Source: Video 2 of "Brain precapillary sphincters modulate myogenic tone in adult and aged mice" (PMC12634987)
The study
The authors use in vivo two-photon microscopy through an acute cranial window over the barrel cortex of anaesthetised, ventilated adult (15–30 weeks) and old (90–110 weeks) mice. They study precapillary sphincters, narrowings where a penetrating arteriole gives off a first-order capillary.

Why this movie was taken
It shows vessels during an acute hypertensive challenge, in which intravenous angiotensin II (about 8 min) raises systemic blood pressure. Green is FITC-dextran in the blood plasma (vessel lumen); red is NG2-DsRed in pericytes and smooth muscle cells. In old mice, autofluorescent debris can also appear, mostly in red. The movie has more than one segment: it opens with a large-view hyperstack (arrow labelled "Sphincter", scale bar 100 µm) and ends with a close-up hyperstack labelled old mouse (scale bar 10 µm). A femoral artery blood pressure trace (mmHg against minutes) is shown at the top. Printed clocks belong to individual segments: 00:00 min in the first frame, 02:17 min in the last.

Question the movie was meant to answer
How, if at all, do the sphincter and neighbouring vessels respond to an abrupt rise in blood pressure?

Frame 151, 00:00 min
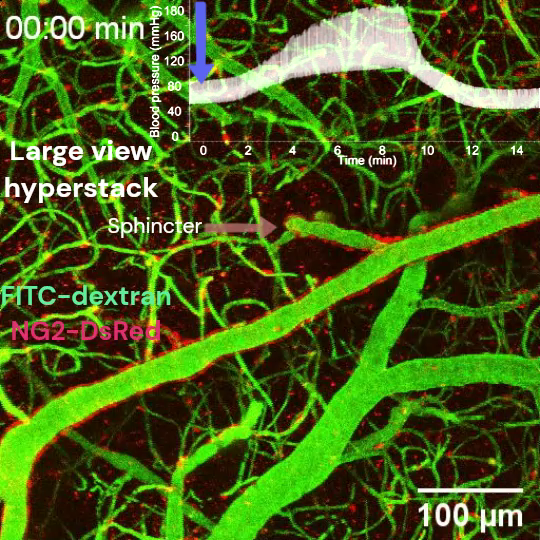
The pial artery feeds this patch of barrel cortex. Its smooth muscle forms a nearly continuous NG2-DsRed sleeve around a dextran-filled lumen roughly 25 µm wide. A side branch, also DsRed-lined, leads to the labelled sphincter, where a penetrating arteriole gives off its first capillary. The broad trunk with converging tributaries lacks such a sleeve and is most likely a draining vein; where it meets the artery, the two probably just overlap in projection. A fine capillary mesh lies between them. The scattered DsRed-channel specks could be pericytes or, if this mouse is old, autofluorescent debris.

In other work, arterial smooth muscle constricts when stretched by pressure (the myogenic response), holding flow steady, and contractile mural cells at sphincters add resistance that shields the capillaries [PMC6971292]. Angiotensin II will test this by raising pressure, although it can also act on vessels directly, so constriction alone would not prove a myogenic cause.

The system is now at baseline: the arrow on the trace marks time zero, with pressure swinging between about 60 and 90 mmHg, before the later climb to systolic peaks of at least 180 (the trace's top label is out of step with its scale). The artery is open and evenly filled, with no focal constriction. The sphincter neck itself is hidden against the arteriole's end at this scale, but the probable first-order capillary leaving it can be followed, about 7-9 µm wide.

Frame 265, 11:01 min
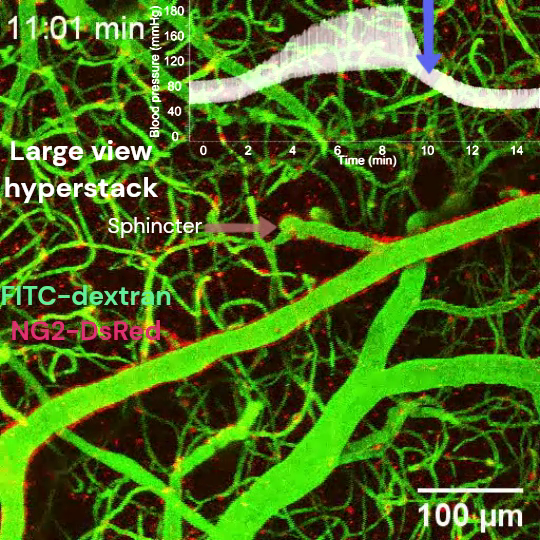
The pressure surge has widened the small vessels beyond the sphincter while the pial artery held its calibre. As angiotensin II took systolic pressure to at least 180 mmHg and then washed out (now falling through about 100), the artery stayed within about 5% of its resting 23-27 µm: marginally slimmer during the climb, marginally wider around the peak. A passive tube would be expected to distend, so its smooth muscle probably added tone, or the wall was already stiff.

The penetrating arteriole's feeding branch also holds at about 15-16 µm. The probable first-order capillary leaving the labelled sphincter does not: it widens by roughly a fifth, from about 9 to 10.5 µm near the branch point, slowly from about 4 min and most by 9-10 min. So some of the load probably passes the sphincter, though its neck stays hidden against the arteriole. Other small vessels look up to 10% wider, so slight blur may account for part of this.

A vein crossing near the artery's bend grows wider and much more distinct up to its junction with the draining trunk, and continues to do so as pressure begins to fall. Venous filling or axial displacement of the cortex could each explain it; the tissue also slides sideways by about 2 µm. No dextran cloud appears around the vessels, so there is no gross plasma leakage.

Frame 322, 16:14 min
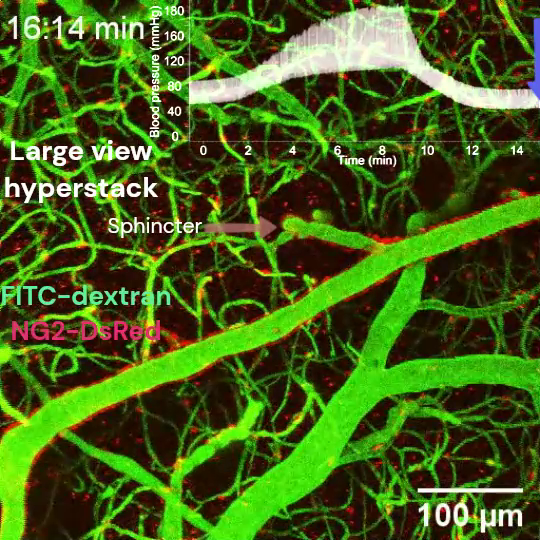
The circulation has come through the hypertensive episode and settled. As the angiotensin II effect wears off, pressure falls to a plateau of about 50-75 mmHg, slightly below baseline. Through this fall the pial artery keeps nearly the same dextran-filled width and an intact DsRed sleeve, with no collapse, lasting bulge or focal spasm. Active tone is probably being readjusted as wall stress drops, but a stiff wall would look similar.

The first-order capillary beyond the sphincter recoils: its lumen near the branch point narrows from about 10.3 to 9.5 µm, most of the way back to its resting 9 µm, while the penetrating arteriole's feeding branch stays at about 15 µm. A distended wall unloading as pressure drops would do this, and the match with the pressure fall favours that over a lasting dilator effect; returning mural tone could add to it. A depth shift remains possible, because the vein near the artery's bend also becomes somewhat fainter and slimmer, partly reversing its earlier change.

The capillary mesh stays perfused and no dextran cloud appears, so there is no obvious delayed leak or widespread loss of flow. The sphincter's own response needs the close-up.

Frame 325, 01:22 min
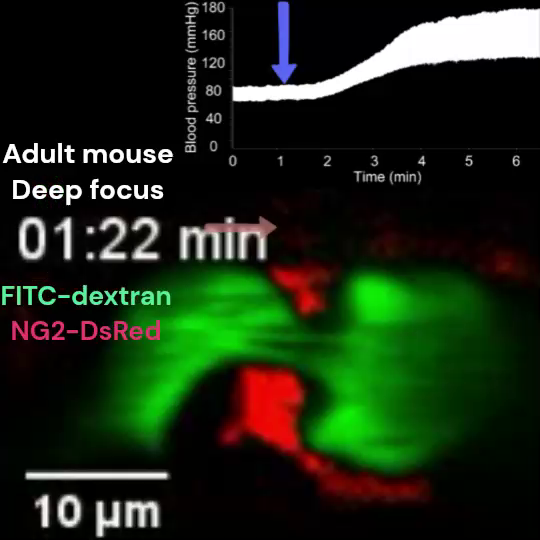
At baseline, this adult mouse's precapillary sphincter holds the capillary entrance narrow. The movie has cut to a close-up with a different pressure trace, so the change of scene is not a vascular response. Its marker sits just before the angiotensin II rise, with pressure still about 65–90 mmHg.

The large lumen, about 14 µm across, is probably the penetrating arteriole. It opens into the curving first-order capillary, about 6 µm wide, through a neck of roughly 3 µm. Strongly DsRed-positive mural cells flank this neck, as expected for an encircling sphincter cell cut in optical section. They probably hold it under tone, although part of the narrowing could be structural. Because resistance scales with about the inverse fourth power of radius, even this short neck could take up a substantial pressure drop.

Dark streaks in the plasma are probably red cells passing during the scan, so the neck is narrowed but still open to flow. Its response to pressure has yet to be shown.

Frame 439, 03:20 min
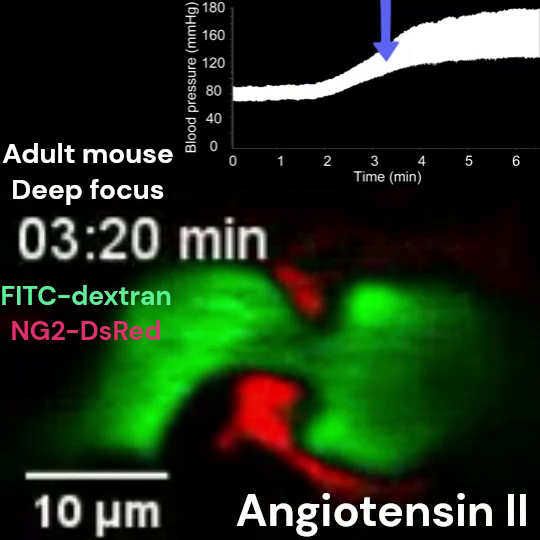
The sphincter is already beginning to yield as angiotensin II drives pressure up from about 65-90 to 105-140 mmHg. The neck between its DsRed-positive flanks creeps from about 3.1 to 3.6 µm, slowly and without reversal once pressure starts to rise, and the flanks themselves move about half a micrometre apart. No constriction precedes it. Mural tone and wall stiffness probably still carry most of the load, since the change is small against a near-doubling of pressure, but even this would cut the neck's resistance by perhaps 40%.

The vessels on either side diverge. The penetrating arteriole shrinks by only about 3-5%, perhaps an early myogenic or direct angiotensin response. The first-order capillary grows fuller and brighter, its curved segment widening from about 6.4 to 7 µm, mostly after 03:00, as if added pressure is reaching its more compliant wall. The arteriole's plasma signal later dims as the capillary's brightens, and the DsRed bodies look slightly thinner, so a small focal shift could account for part of these changes.

The dark red-cell streaks are less distinct, but plasma still fills the neck, so it remains open. Pressure is still rising.

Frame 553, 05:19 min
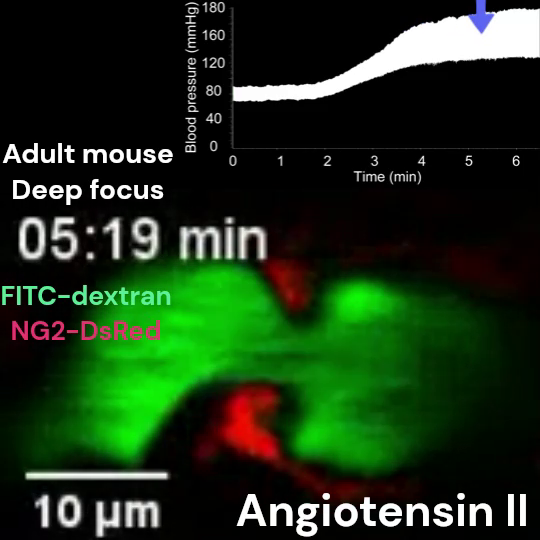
The sphincter gives way more clearly as the pressure load mounts. Pressure climbs steeply until about 4 min, then more slowly, to a diastolic near 125-130 and a systolic of at least 170 mmHg. The neck widens from about 3.6 to 4.5 µm, mostly between 04:00 and 04:40, as its DsRed-positive flanks move more than a micrometre further apart. Stretch has probably exceeded what mural tone could offset, although a locally released dilator could act similarly.

The first-order capillary dilates too, from about 7 to 8 µm. Its outer wall moves farther than the junction, which drifts about 1 µm, so drift alone does not explain the widening. The penetrating arteriole narrows marginally until about 03:40 and then holds, so it shows no sustained further constriction. The mural cell inside the bend looks thinner and patchier, perhaps from stretch, but a focal shift could cause this and exaggerate the opening.

The neck remains the narrowest segment, yet this widening could more than halve its resistance, passing more pressure downstream. Red-cell streaks again cross it, and no dextran leak is visible.

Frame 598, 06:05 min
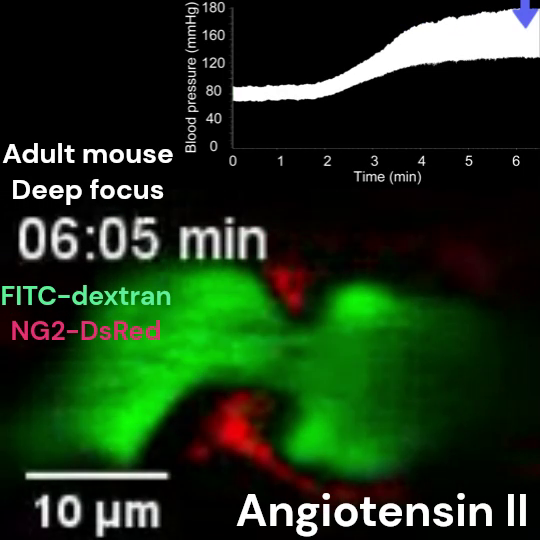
The sphincter has settled into its partly opened state: it neither regains its baseline narrowness nor gives way much further. Its neck stays about 4.5-5 µm across, and any extra widening since 05:19 is near the limit of what can be measured. Pressure has almost levelled off, at a diastolic near 130 and a systolic of at least 180 mmHg, so stretch and the wall's resistance, probably mural tone plus matrix stiffness, seem close to balance.

The load is also more pulsatile. Pulse pressure has grown from about 20 to at least 50 mmHg, so each heartbeat probably strains the wall more than at baseline, although this scan cannot resolve single beats.

The first-order capillary stays dilated, and the penetrating arteriole does not constrict further, so neither shows a delayed myogenic recovery here. The DsRed-positive cell inside the bend looks patchier at the end, but its outline varies between scans, so a focal shift is as likely as stretch. Changing dark streaks still cross the neck, consistent with continuing red-cell flow, and no dextran leak appears.

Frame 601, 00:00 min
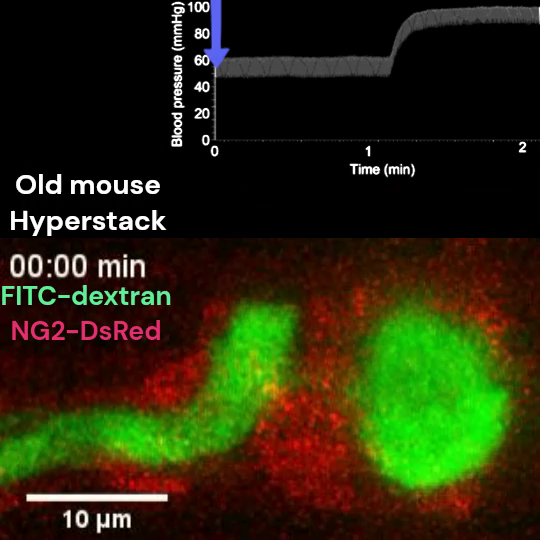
The adult sphincter stays partly open in its last two seconds, so that segment ends under load without showing whether it would recover its tone. The movie then cuts to an old mouse, so the new vessel shapes are not a response.

This animal is at baseline, at only about 48-62 mmHg, lower than the adult's 65-90. Its arterioles may therefore already be partly relaxed by autoregulation. The large oval lumen, about 10-13 µm across, is probably the penetrating arteriole, with patchy DsRed at its rim. Beside it runs a bending vessel about 4 µm wide, probably the first-order capillary, bordered by DsRed-positive mural cells.

A diffuse DsRed patch fills the space between them, probably sphincter or junctional mural cells, though aged-tissue autofluorescence could contribute. No open neck joins the lumens here; it probably lies outside these planes, so a closed sphincter cannot be inferred. Pressure will jump to about 90-100 mmHg just after 1 min, far more abruptly than in the adult, leaving mural cells less time to adjust.

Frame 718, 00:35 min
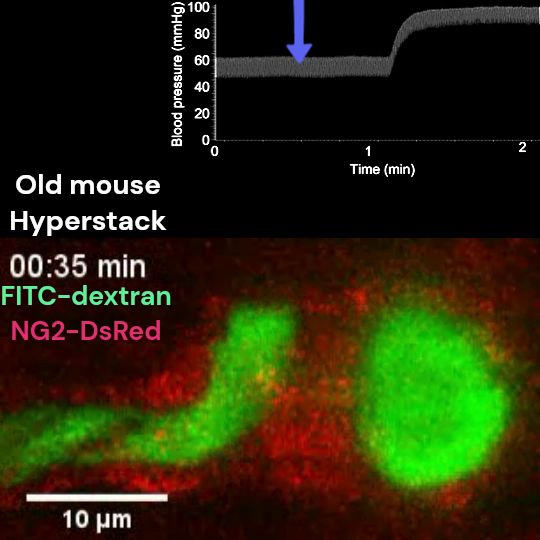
The old mouse's vessels are holding a steady resting calibre while pressure stays at about 48-62 mmHg, so this interval gives a stable reference for the coming jump. The penetrating arteriole remains about 11-13 µm across and the probable first-order capillary close to 4 µm at its bend, and the DsRed-positive mural cells there keep their positions. No slow rhythmic narrowing (vasomotion) appears: with a scan roughly every 1.3 s, the arteriole's mean diameter varies by only about 1%. Either resting tone is steady or the vessel is too relaxed at this low pressure to oscillate.

The capillary carries moving red cells: oblique dark streaks break up its plasma signal at 00:11 and again at 00:35, yet the full-width lumen returns in between. The ragged, pinched look now is therefore probably cells excluding dextran during the scan, not pericyte constriction.

A faint haze between the lumens, over the DsRed patch, could be out-of-focus plasma in the sphincter neck, but it is too weak to show whether the neck is open.

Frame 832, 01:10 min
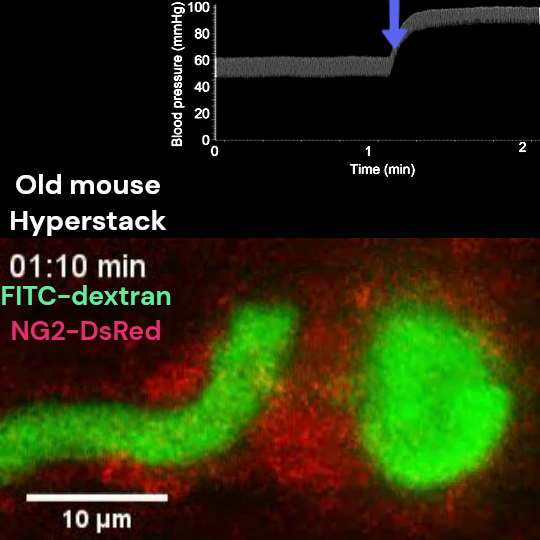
The old mouse's vessels have only just met the pressure rise, and their walls have not yet visibly responded. Pressure stays at about 48-62 mmHg until roughly 01:08, then turns sharply upward and is already near 70. The penetrating arteriole keeps its outline at about 10-13 µm, and the DsRed-positive mural cells at the capillary bend stay in place. This is no evidence of a failed response: in other arterioles, myogenic constriction usually takes several seconds or longer to develop, and only about two seconds have passed.

The probable first-order capillary is now evenly filled with dextran, but still about 4 µm wide. Dark streaks moved along it in most scans up to 01:03 while its outer walls held position, strengthening the view that red cells, rather than pericyte constriction, made it look ragged. A plasma gap, or faster cells blurring in the scan, could explain the smooth filling; dilation is not needed.

The lumens still show no clear connecting neck, so the sphincter's state remains unknown.

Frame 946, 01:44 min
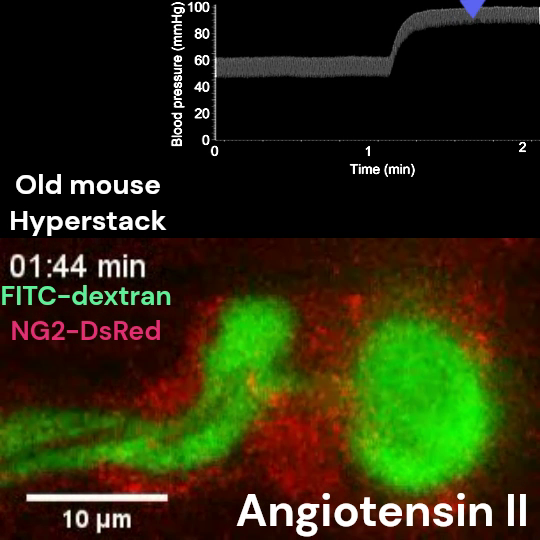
The old mouse's vessels have constricted briefly against the pressure jump and are already relaxing. Pressure climbs mostly within 15-20 s, then levels near 88-98 mmHg. The first-order capillary narrows first: its bend is slimmer by about 01:19, falls from 3.8 to about 2.8 µm by 01:33-01:40, and has recovered only to about 3.2 µm now. The penetrating arteriole follows from about 01:23, shrinking from a mean diameter of 11.8 to 11.1 µm around 01:27-01:37 and losing its side bulge; it is now back to about 11.6 µm.

A delay of about 10-15 s fits a myogenic response, and the proportionally larger change in the capillary suggests that its DsRed-positive mural cells contract too; direct angiotensin action is an alternative. The vessels also shift by about half a micrometre and their signal dims slightly, so a passing focal change could produce part of it. Dark streaks along the capillary suggest that red cells keep moving.

A faint plasma thread, clearer from about 01:38, reaches from the capillary toward the arteriole through the DsRed patch. It is probably the narrow sphincter neck, so some plasma continuity is likely; pressure-driven opening cannot be separated from the neck moving into focus.

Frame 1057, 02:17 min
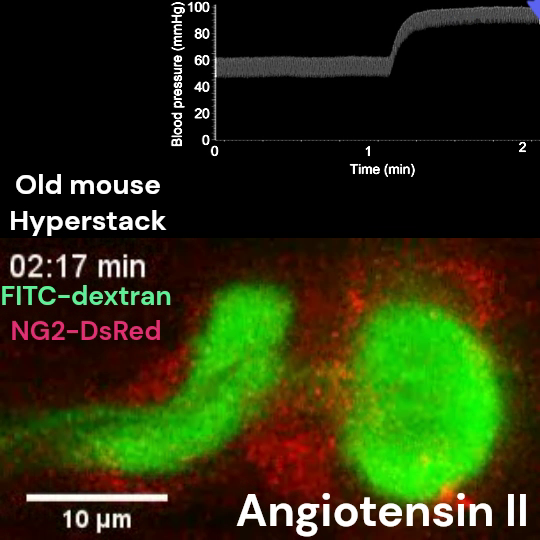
The old mouse's vessels now give way under the sustained load: the penetrating arteriole and the first-order capillary lose the rest of their constriction and widen past their resting size. Pressure holds at about 90-100 mmHg, yet the arteriole's mean diameter grows from about 11.6 to 12.8 µm, against 11.8 at rest. The capillary bend goes from about 3.2 to 4.4 µm, against 3.8 at rest, and the limb above it from about 5 to 6. Both pass their resting width near 02:00 and stay wide to the end. The earlier constriction was therefore transient, or partly a focal change.

Widening well after pressure levelled off suggests that mural tone yields or the wall creeps under stretch, though a dilator signal is possible. A focal shift may add to it, since the DsRed inside the bend fades and the capillary's outline moves.

Only a faint, changing plasma bridge joins the lumens, clearer than at rest but too soft to measure, so this sphincter's calibre stays unknown. Still, the wider capillary suggests that upstream resistance does not fully shield it, much as in the adult. No dextran leak appears, and recovery is not shown.

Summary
A penetrating arteriole feeds each first-order capillary through a neck wrapped by contractile mural cells, whose tone adds resistance and can limit the pressure passed downstream. In the large view (00:00–16:14), the pial artery kept its calibre within about 5% and its NG2-DsRed sleeve as systolic pressure rose to at least 180 mmHg and fell again, suggesting adjusted tone or a stiff wall. The probable first-order capillary beyond the labelled sphincter widened by about a fifth (9 to 10.5 µm), then largely returned.

In the adult close-up, the neck was about 3.1 µm at 01:22 and widened without a prior constriction as pressure climbed: 3.6 µm at 03:20 and about 4.5 µm by 05:19, with most of the opening over by 04:40. The first-order capillary went from about 6.4 to 8 µm. Both stayed open at 06:05, at a diastolic near 130 mmHg.

In the old mouse, calibres were steady until pressure jumped at about 01:08. The capillary bend then narrowed from 3.8 to about 2.8 µm and the arteriole from 11.8 to 11.1 µm, lowest around 01:27–01:40. Both recovered and ended wider than at rest, at about 4.4 and 12.8 µm. No gross dextran leak appeared. Neither close-up includes recovery from the pressure load.

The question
The movie answers partly. The adult sphincter does not visibly constrict; it opens progressively as pressure rises, and its capillary dilates too; compare 01:22, 03:20 and 05:19. It remains the narrowest segment, so it probably still adds resistance but does not fully shield the capillary. The old mouse's arteriole and capillary constrict briefly, then widen (00:35, 01:33, 02:17), but its sphincter neck is never clear enough to measure. The pial artery barely changes, while the capillary downstream of the labelled sphincter swells with the surge (00:00–16:14).

Focal shifts could exaggerate these small changes, and angiotensin II can act on vessels directly. With one animal per close-up and different pressure challenges, the movie cannot establish an effect of age.

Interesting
1. The old mouse's vessels respond in two phases: a brief narrowing some 10–30 s after the jump, then dilation past resting size from about 02:00, although pressure had levelled off near 01:25. Mural cells may contract and then lose tone, or the wall may creep under stretch. Confidence is low to moderate because focus may shift. Mural calcium imaging with full z-stacks, and repetition with calcium-free perfusion to abolish active tone, would separate these.

2. Pulse pressure grows from about 20 to at least 50 mmHg in the adult but stays near 10–14 mmHg in the old mouse. The adult sphincter may therefore yield to pulsatile strain as well as mean pressure. The trace difference is clear, though the top of the adult scale is unevenly labelled; its effect is a guess. Fast line scans gated to the heartbeat, with matched mean pressures, would test it.

3. A dark gap separates dextran from DsRed on the arteriolar side of the adult neck (01:22, 06:05). Electron microscopy of mouse cortex found abundant elastin between endothelium and mural cells at precapillary sphincters, with collagen outside [PMC10762554], so the gap may be endothelium plus an elastic layer that lets the neck stretch but limits its opening. The gap is visible, but its identity here is uncertain. Endothelial, glycocalyx and elastin labels would identify it.

